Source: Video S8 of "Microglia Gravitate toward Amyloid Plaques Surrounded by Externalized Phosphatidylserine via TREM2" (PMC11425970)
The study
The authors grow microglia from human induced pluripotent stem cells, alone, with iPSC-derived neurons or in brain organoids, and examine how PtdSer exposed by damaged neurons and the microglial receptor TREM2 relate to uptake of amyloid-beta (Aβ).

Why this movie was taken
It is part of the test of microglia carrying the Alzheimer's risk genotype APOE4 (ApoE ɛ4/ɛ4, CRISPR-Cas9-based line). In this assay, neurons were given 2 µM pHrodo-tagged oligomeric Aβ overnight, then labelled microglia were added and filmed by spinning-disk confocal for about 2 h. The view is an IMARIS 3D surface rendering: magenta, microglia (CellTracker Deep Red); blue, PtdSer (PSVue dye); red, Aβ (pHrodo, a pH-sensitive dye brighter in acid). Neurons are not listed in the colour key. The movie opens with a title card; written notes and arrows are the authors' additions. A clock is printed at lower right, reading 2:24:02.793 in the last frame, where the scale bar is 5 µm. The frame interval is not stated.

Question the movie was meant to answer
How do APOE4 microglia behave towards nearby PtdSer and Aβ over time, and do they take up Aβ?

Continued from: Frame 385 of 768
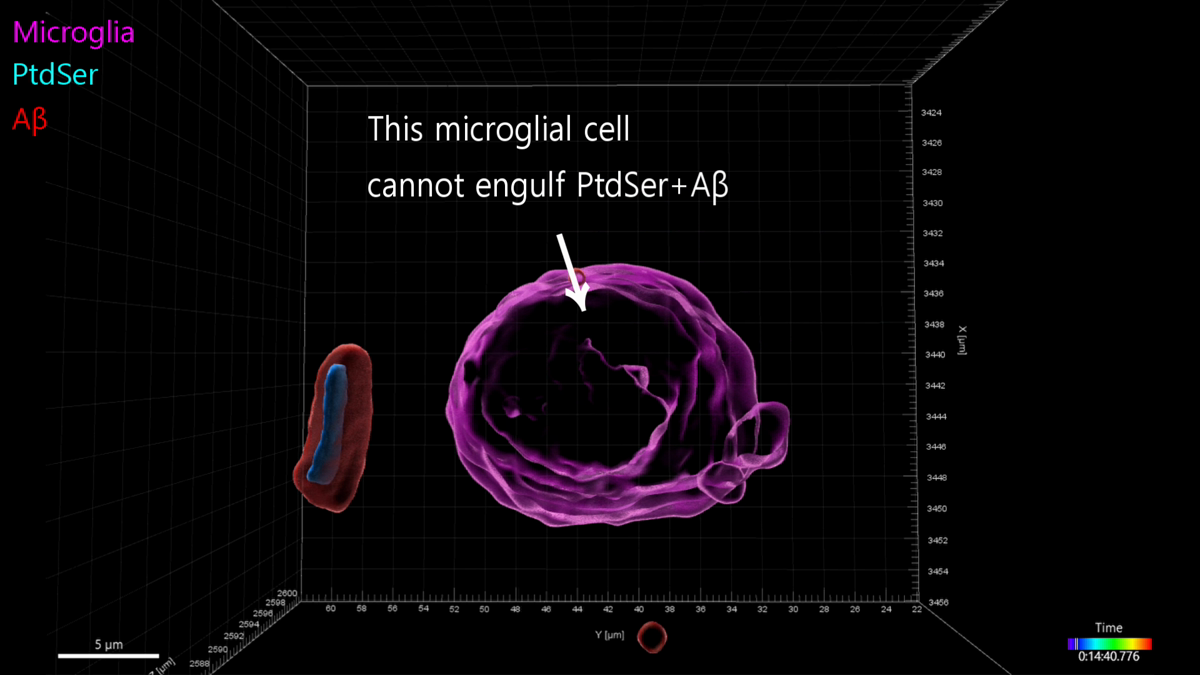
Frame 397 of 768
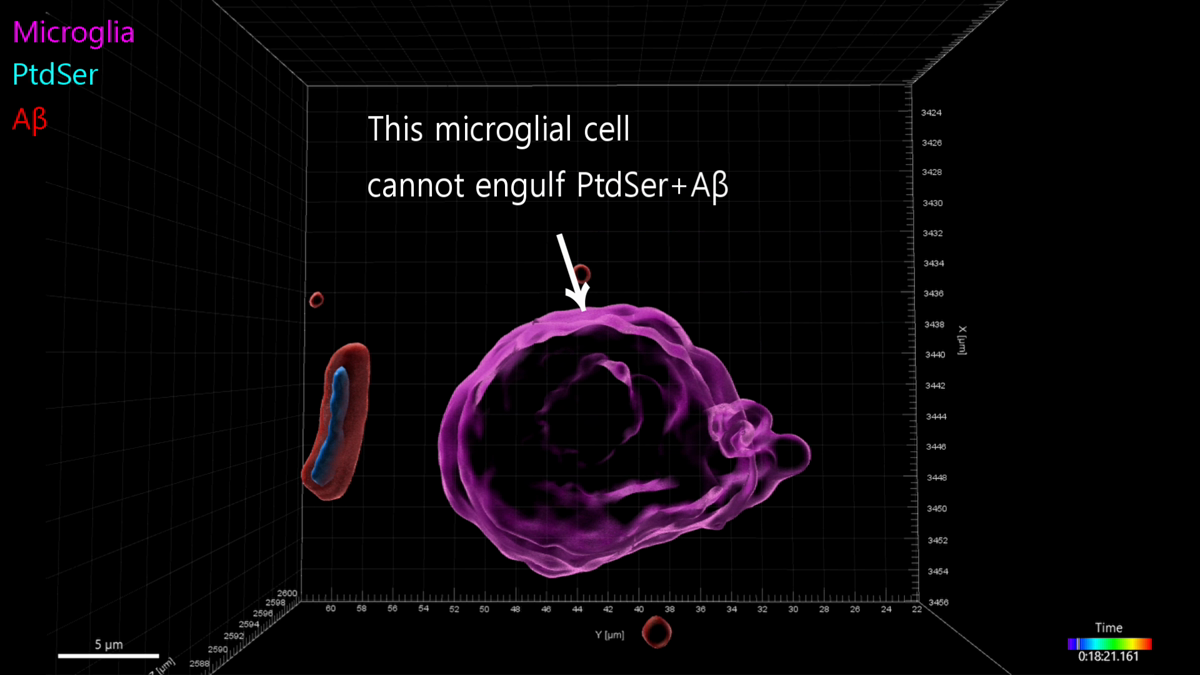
The APOE4 microglion keeps crawling past its target rather than toward it. In 3 min 40 s its body shifts about 2 µm sideways, while the gap stays near 3.7 µm and no process or phagocytic cup reaches across. The target, which had been travelling the same way, now stops, and the two small pHrodo-Aβ particles hardly move, so this step is the cell's own migration, not drift, and the two are not locked together.

One of those particles is the spot once at the cell's margin. It now lies clear of the membrane, so it was not stably engulfed.

The side facing away from the target tapers and carries the blebs, now a folded cluster plus a rounded lobe. Actomyosin pressure probably lifts membrane off the cortex there, as at a contractile rear, though stress could also cause blebbing. PSVue stays within the target. A new pHrodo-Aβ particle, about 0.75 µm across, appears near its tip and could be shed material or signal crossing the rendering threshold. Without contact, this still tests approach rather than engulfment.

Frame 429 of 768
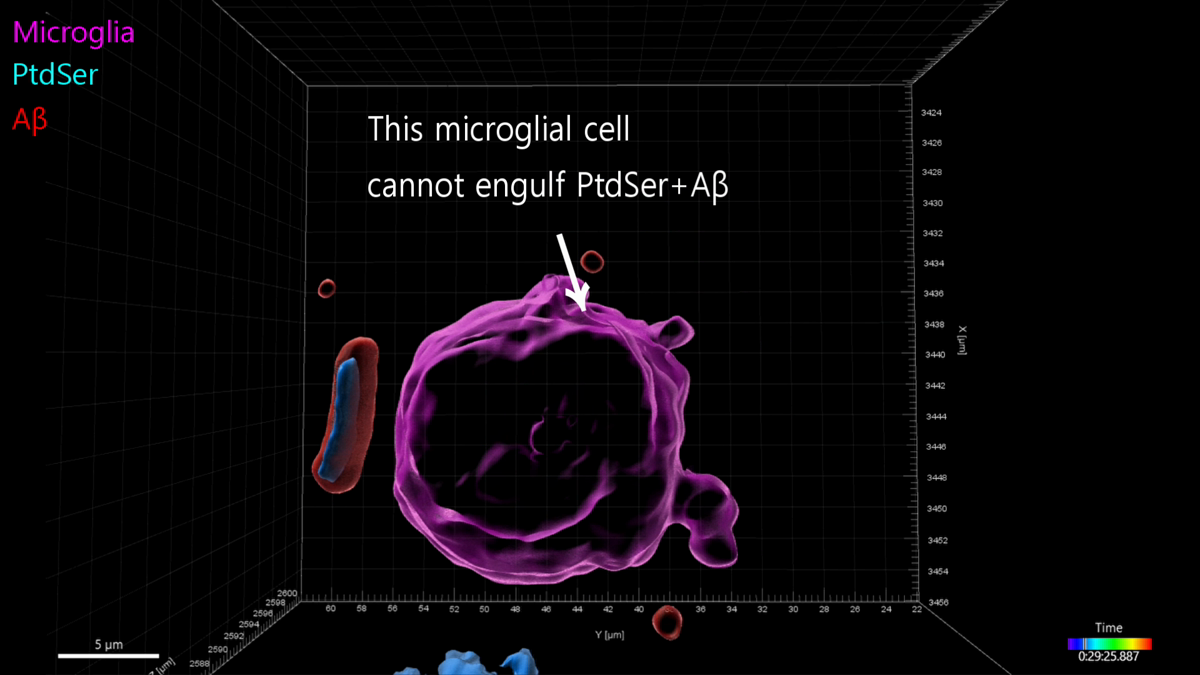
The APOE4 microglion now moves straight toward its target, so my description of it as crawling past no longer fits. The gap holds near 3.5 µm until about 22 min, closes to just over 1 µm by 25:43, then narrows little. The target and small pHrodo-Aβ particles drift only about half a micrometre, mostly the opposite way, so the advance is the cell's own.

The tapered rear pulls in and the cell rounds up, consistent with actomyosin contraction driving the body forward. Blebs and ruffles come and go within minutes on the far and lateral sides, including a new stalked, two-lobed bleb, while the side facing the target stays smooth, with no cup or arms. Membrane too thin to be rendered could still bridge the gap.

Lobed PSVue-positive material without visible pHrodo-Aβ also enters beside the cell, probably damaged-cell debris; part of its appearance may be drift. Not all exposed PtdSer here therefore carries detectable acidic Aβ.

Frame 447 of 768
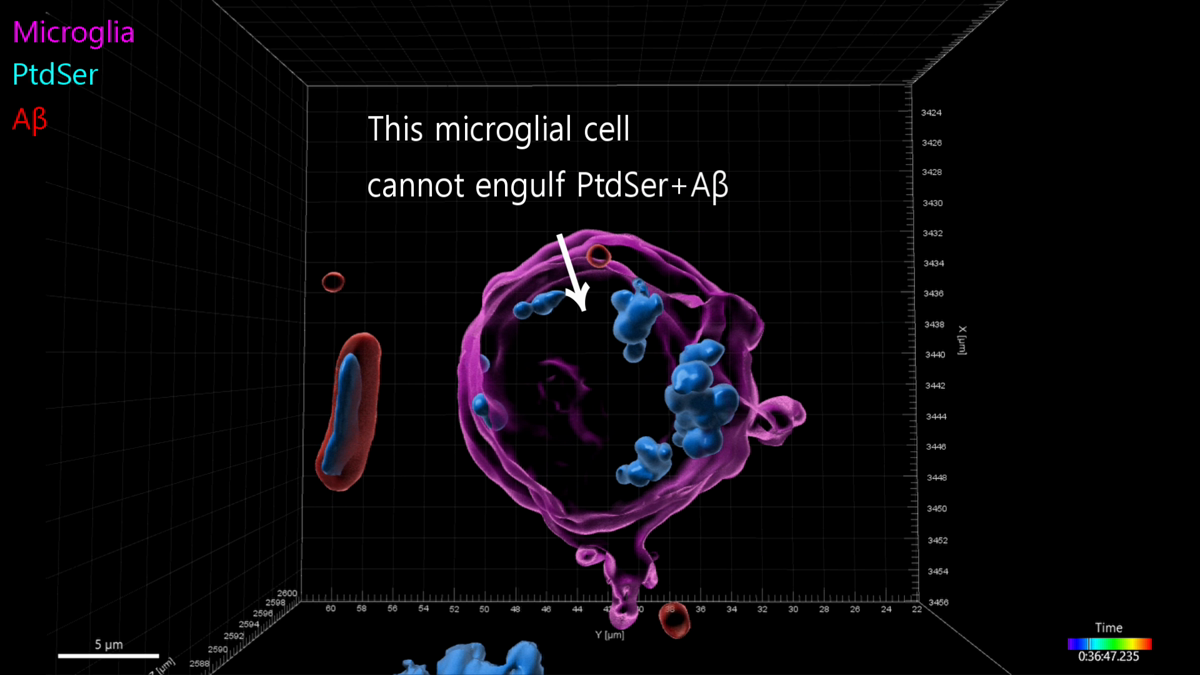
The APOE4 microglion backs away from the large target without visibly enclosing it. The gap stays near 1 µm until 33:07, then widens to about 4 µm by 36:47 as the cell shifts away and sideways; the target barely moves, so the cell itself retreats. The facing side never forms a cup, while the far side keeps reshaping its blebs into a new lobe and a necked projection.

Meanwhile PSVue-positive material appears within the cell outline: two small patches at 33:07, then several lobed clusters, the largest about 5 µm long. None is seen detaching from the target or entering, and none carries visible pHrodo-Aβ. The cell may be exposing its own PtdSer, as stressed or dying cells can, or dye may be reaching its internal membranes; debris taken up earlier or lying above or below it remains possible.

A small pHrodo-Aβ particle now lies inside the outline, but the cell moved across it, so this is overlap, not proven uptake.

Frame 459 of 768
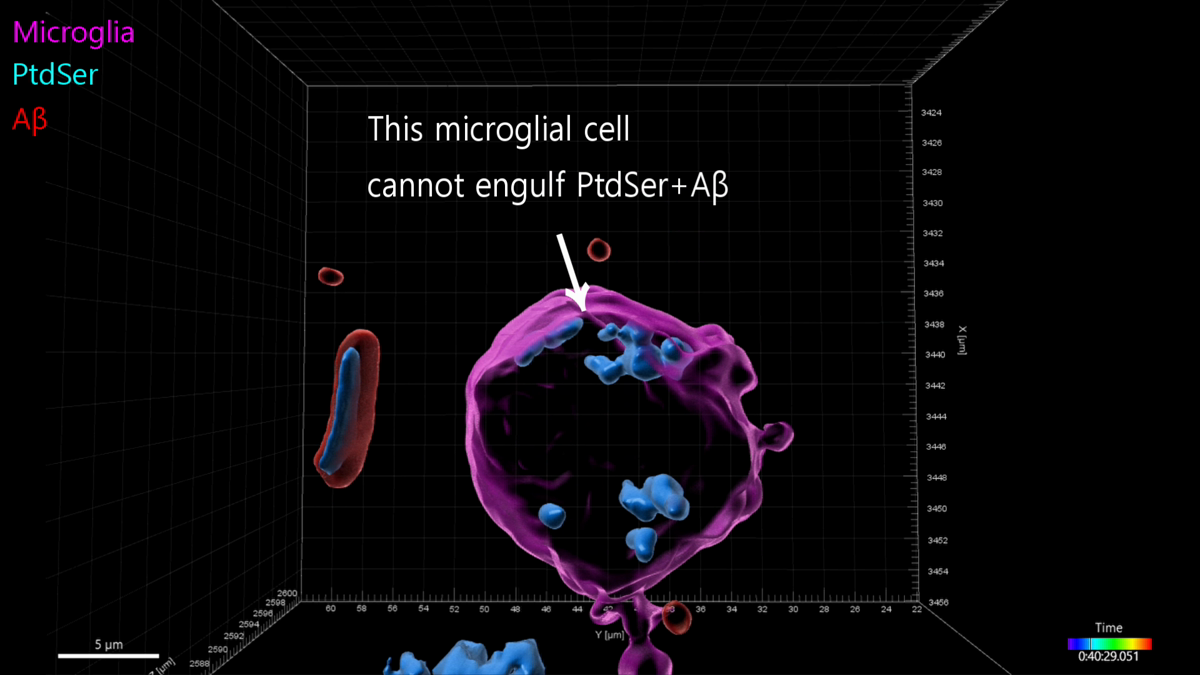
The APOE4 microglion migrates alongside the large target rather than back to it: in 3 min 42 s its body shifts about 3 µm sideways, with a gap of roughly 4 µm and no cup or process reaching across. The target barely moves. The small pHrodo-Aβ particle that overlapped the cell also stays put and now lies outside it, so it was not engulfed.

The necked projection now lies on the advancing side and its neck touches or overlaps a second pHrodo-Aβ particle, about 1.6 µm across, without visibly wrapping it. Blebs therefore do not simply mark this cell's rear; pressure-driven protrusion may contribute, while the lateral bleb shrinks to a stalked knob, probably as its cortex reassembles and contracts.

Two PSVue-positive clusters shift with the cell, by roughly 2 µm, which favours material attached to or inside it over stationary debris. The largest cluster drops out altogether, taking PSVue area within the outline from about 28 to 19 µm²; loss below the rendering threshold is as likely as real removal. The cell's own exposed PtdSer, dye in internal membranes and earlier-acquired debris all remain possible; none carries visible pHrodo-Aβ.

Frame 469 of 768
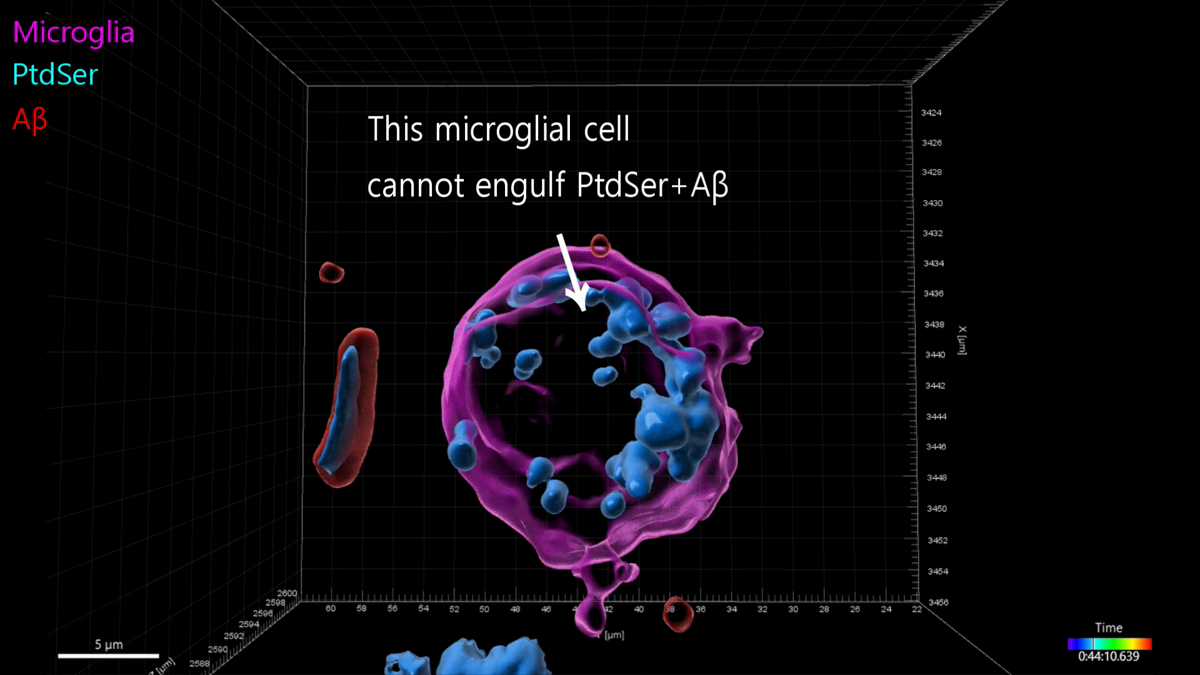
The APOE4 microglion gains more PSVue signal while still not engulfing the large target. In 3 min 42 s PSVue area within its outline rises from about 19 to 47 µm², well above the 28 µm² of two images earlier, so the rise is more than the missing cluster coming back. The clusters form a broken ring near the cell margin, with a lobed mass on the side away from the target, roughly where that large cluster had been; the centre, perhaps occupied by the nucleus, stays mostly clear. PSVue on the target and the nearby debris changes little, so the rise is specific to this cell rather than a general gain in staining. No PSVue-positive material is seen crossing in from outside, which favours the cell exposing its own PtdSer or dye reaching its internal membranes, perhaps under stress. Earlier-eaten debris is less likely but not excluded. None carries visible pHrodo-Aβ.

The cell also reverses, shifting about 2 µm away from its necked projection, which now trails and separates by about 2 µm from the pHrodo-Aβ particle it had touched, leaving that particle behind. The gap to the large target narrows to about 3 µm without a cup. The cell margin reaches another stationary pHrodo-Aβ particle, which shows overlap or contact, not uptake.

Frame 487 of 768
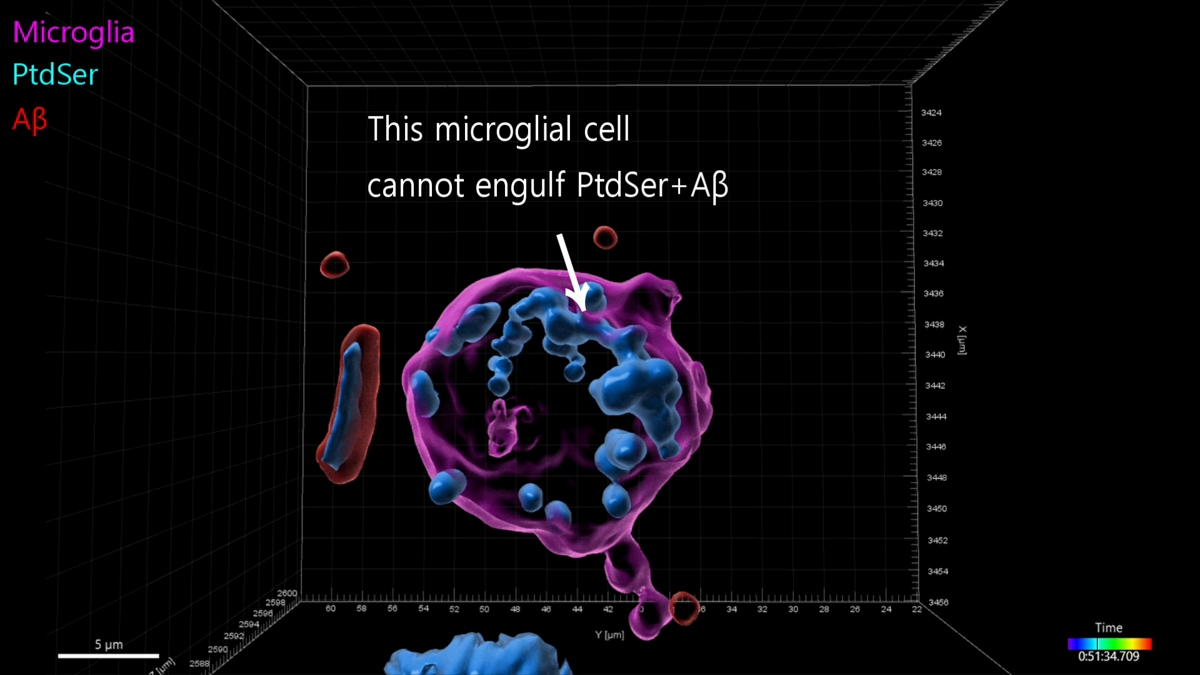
The APOE4 microglion makes a second approach to the large target but still does not engulf it. The gap holds near 3 µm until 47:53, then closes to just over 1 µm by 51:34 as the whole body shifts about 2 µm; the target stays put. The facing margin remains broad, without a cup, so the cell may fail to make or hold contact.

A new CellTracker-bounded structure appears within the cell outline at 47:53, on the target-facing half, and is about 2 µm across by 51:34. It could be a vacuole, a fold, or a spot where cytoplasm is thinning; it holds no visible pHrodo-Aβ.

The necked projection stretches into a beaded tether while the body moves away. Its tip also swings to touch or overlap, for the second time, the stationary pHrodo-Aβ particle, so passive trailing does not fully explain it; neither capture nor uptake is visible. The particle last at the cell margin now lies clear of it, so it was not engulfed.

PSVue area within the outline rises to about 59 µm² at 47:53, then returns to about 47 µm² and rearranges into beaded chains around the clear centre. Membrane trafficking, changing exposure or signal near the rendering threshold could all cause this; it does not look like steady dye leakage. No visible pHrodo-Aβ accompanies it.

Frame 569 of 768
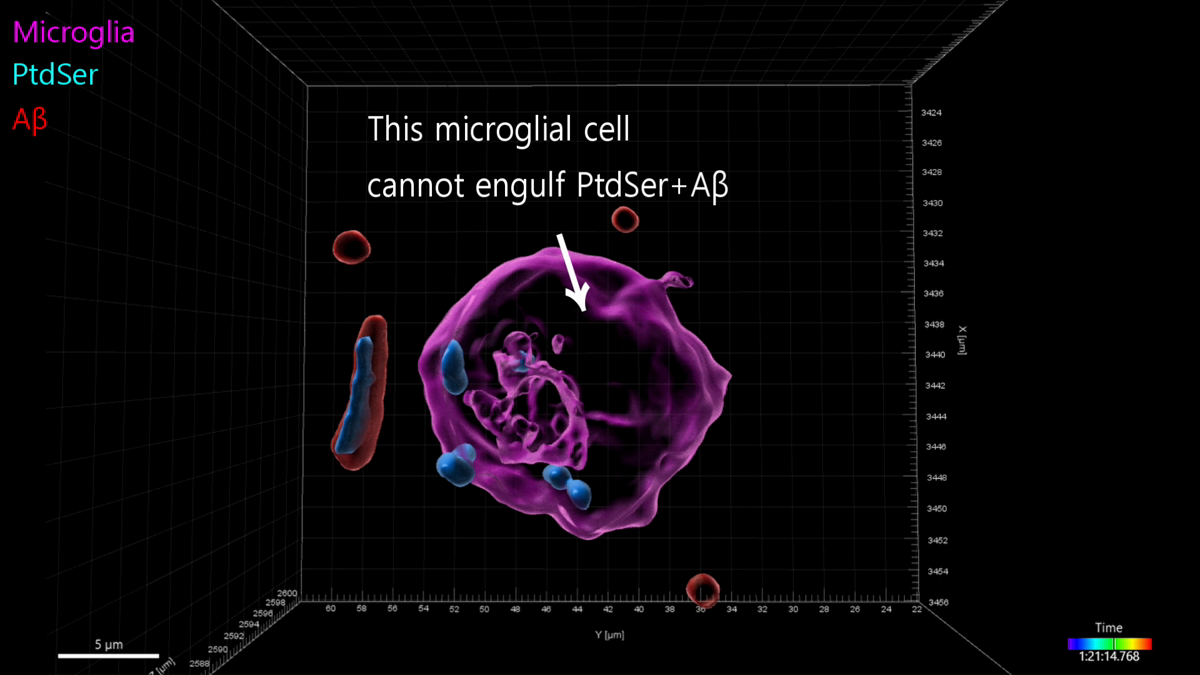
The APOE4 microglion largely stops migrating and still does not engulf the large target. Over nearly 30 minutes the gap stays between 1 and 2 µm without a cup, and the cell's roughly 1 µm shift matches that of the free pHrodo-Aβ particles, so it is mostly drift. Its projected area falls from about 175 to 160 µm², suggesting loss of volume or contraction.

The cortex still protrudes. The beaded tether stands off its particle at 55:17, touches it again at 58:58 and is gone by 1:02:40; another projection reaches to within about 0.5 µm of the particle at 1:17:33 and is gone by 1:21:14. The particle stays behind each time, so even this small Aβ was not captured.

PSVue within the cell holds at 43–53 µm² until 1:17:33, then all the far-side mass vanishes within one 3 min 42 s step, leaving a few clusters, mainly toward the target. Loss below the rendering threshold fits such an abrupt change better than gradual internalization or shedding. The nearby debris vanishes earlier, between 1:10:06 and 1:13:50.

The CellTracker-bounded structure inside the cell grows to about 6–7 µm, perhaps vacuoles or reorganized cytoplasm. This weakens my reading of the clear centre as simply nucleus. It contains no visible pHrodo-Aβ.

The target's pHrodo-Aβ outline narrows from about 2.8 to 2.3 µm while the free particle beside it swells from 1.4 to 1.8 µm, so the change is not uniform bleaching.

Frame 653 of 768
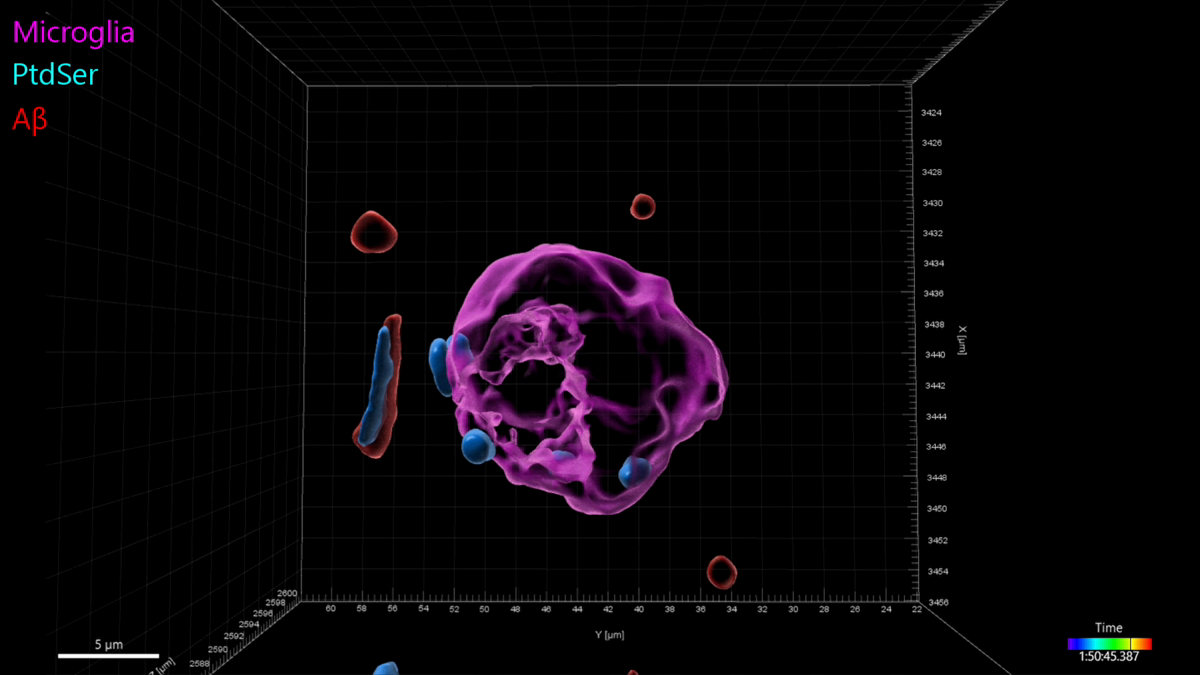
The APOE4 microglion stays in place and contracts slightly, with no cup around the large target. Its width falls from about 15.5 to 14 µm: once the slow drift shared with the free particles is set aside, both sides draw inward. The gap to the target widens from about 1.6 to 2.3 µm. A lobed bleb pointing toward a free pHrodo-Aβ particle forms at 1:24:56, stays about 2 µm short of it and is gone by 1:28:38, so the cortex can still protrude.

The far-side PSVue mass returns in nearly the same shape and place at 1:24:56, is missing at 1:35:58 and 1:39:40, returns once more at 1:43:24 and is missing again from 1:47:04. Switching as one unit is the mark of a rendering dropout, not of internalization or shedding, although its area also declines a little between appearances. One persistent cluster ends up jutting past the margin facing the target, suggesting some PtdSer is at the cell surface, either its own or on attached debris.

The target's pHrodo-Aβ outline thins further, to about 1.7 µm, perhaps through leakage or rising pH, while the free particle beside it reaches about 2.2 µm; no Aβ appears in the microglion. The internal CellTracker-bounded meshwork lengthens to about 9 µm around a cavity, possibly vacuolation or the nuclear boundary.

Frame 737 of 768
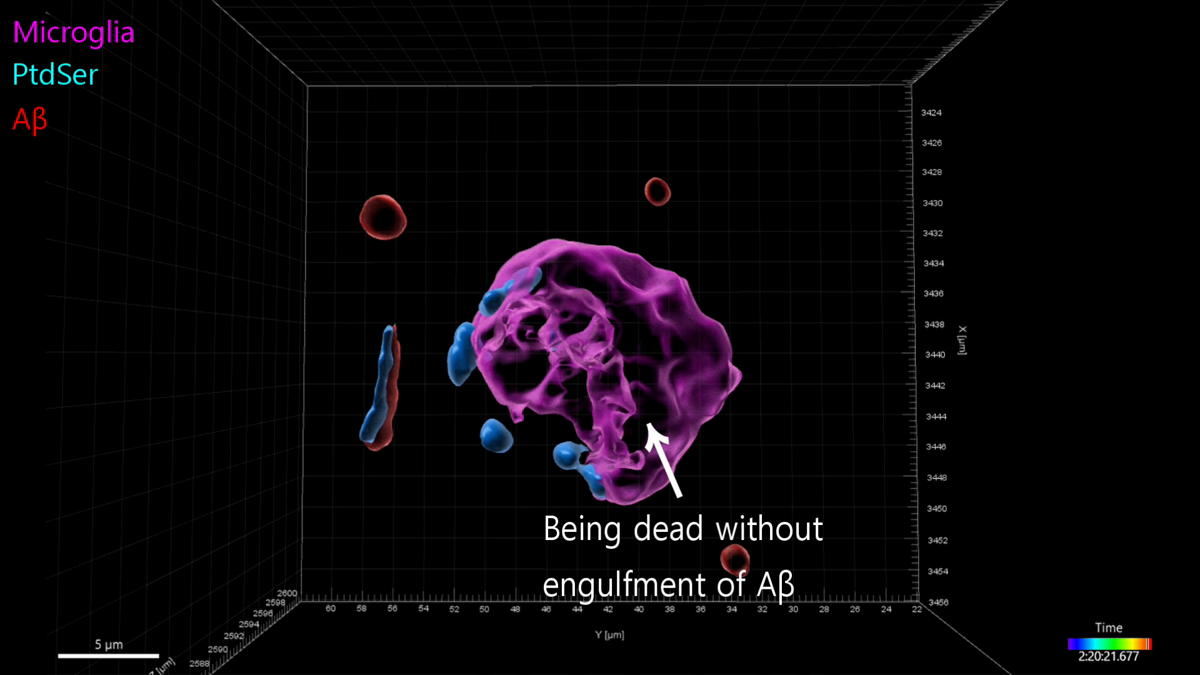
The APOE4 microglion loses part of its rendered edge and may be dying: the low-CellTracker cavity that had lain inside it reaches the margin and opens it. The opening appears by 2:09:16 on the target-facing flank and widens by 2:20:21, leaving a missing stretch of margin and a strut of CellTracker-positive material. Leakage of labelled protein or local cytoplasmic thinning could explain this, with the rendering threshold exaggerating the gap. The opening makes an intact vacuole or nuclear boundary a poorer explanation for the whole cavity. PSVue-positive clusters remain along the former edge, perhaps on membrane with too little cytoplasm to render; the larger far-side PSVue mass does not return.

A perforated outline alone does not prove death. In the same paper's TREM2 control movie, a microglion carrying pHrodo-Aβ also takes on a perforated CellTracker outline, yet it still changes position. Here the outer margin elsewhere stays ruffled and only drifts or sways by about 1 µm, with no new blebbing or fragmentation, so classical apoptosis is not shown. The authors' "dead" label appears at 1:50:45, before the opening; it is plausible after such lasting immobility, but no viability dye confirms it.

The gap to the target has widened to about 3.5 µm and no Aβ appears inside. Stress or phototoxicity could have impaired engulfment before death, so this late stage tests APOE4 phagocytosis poorly.

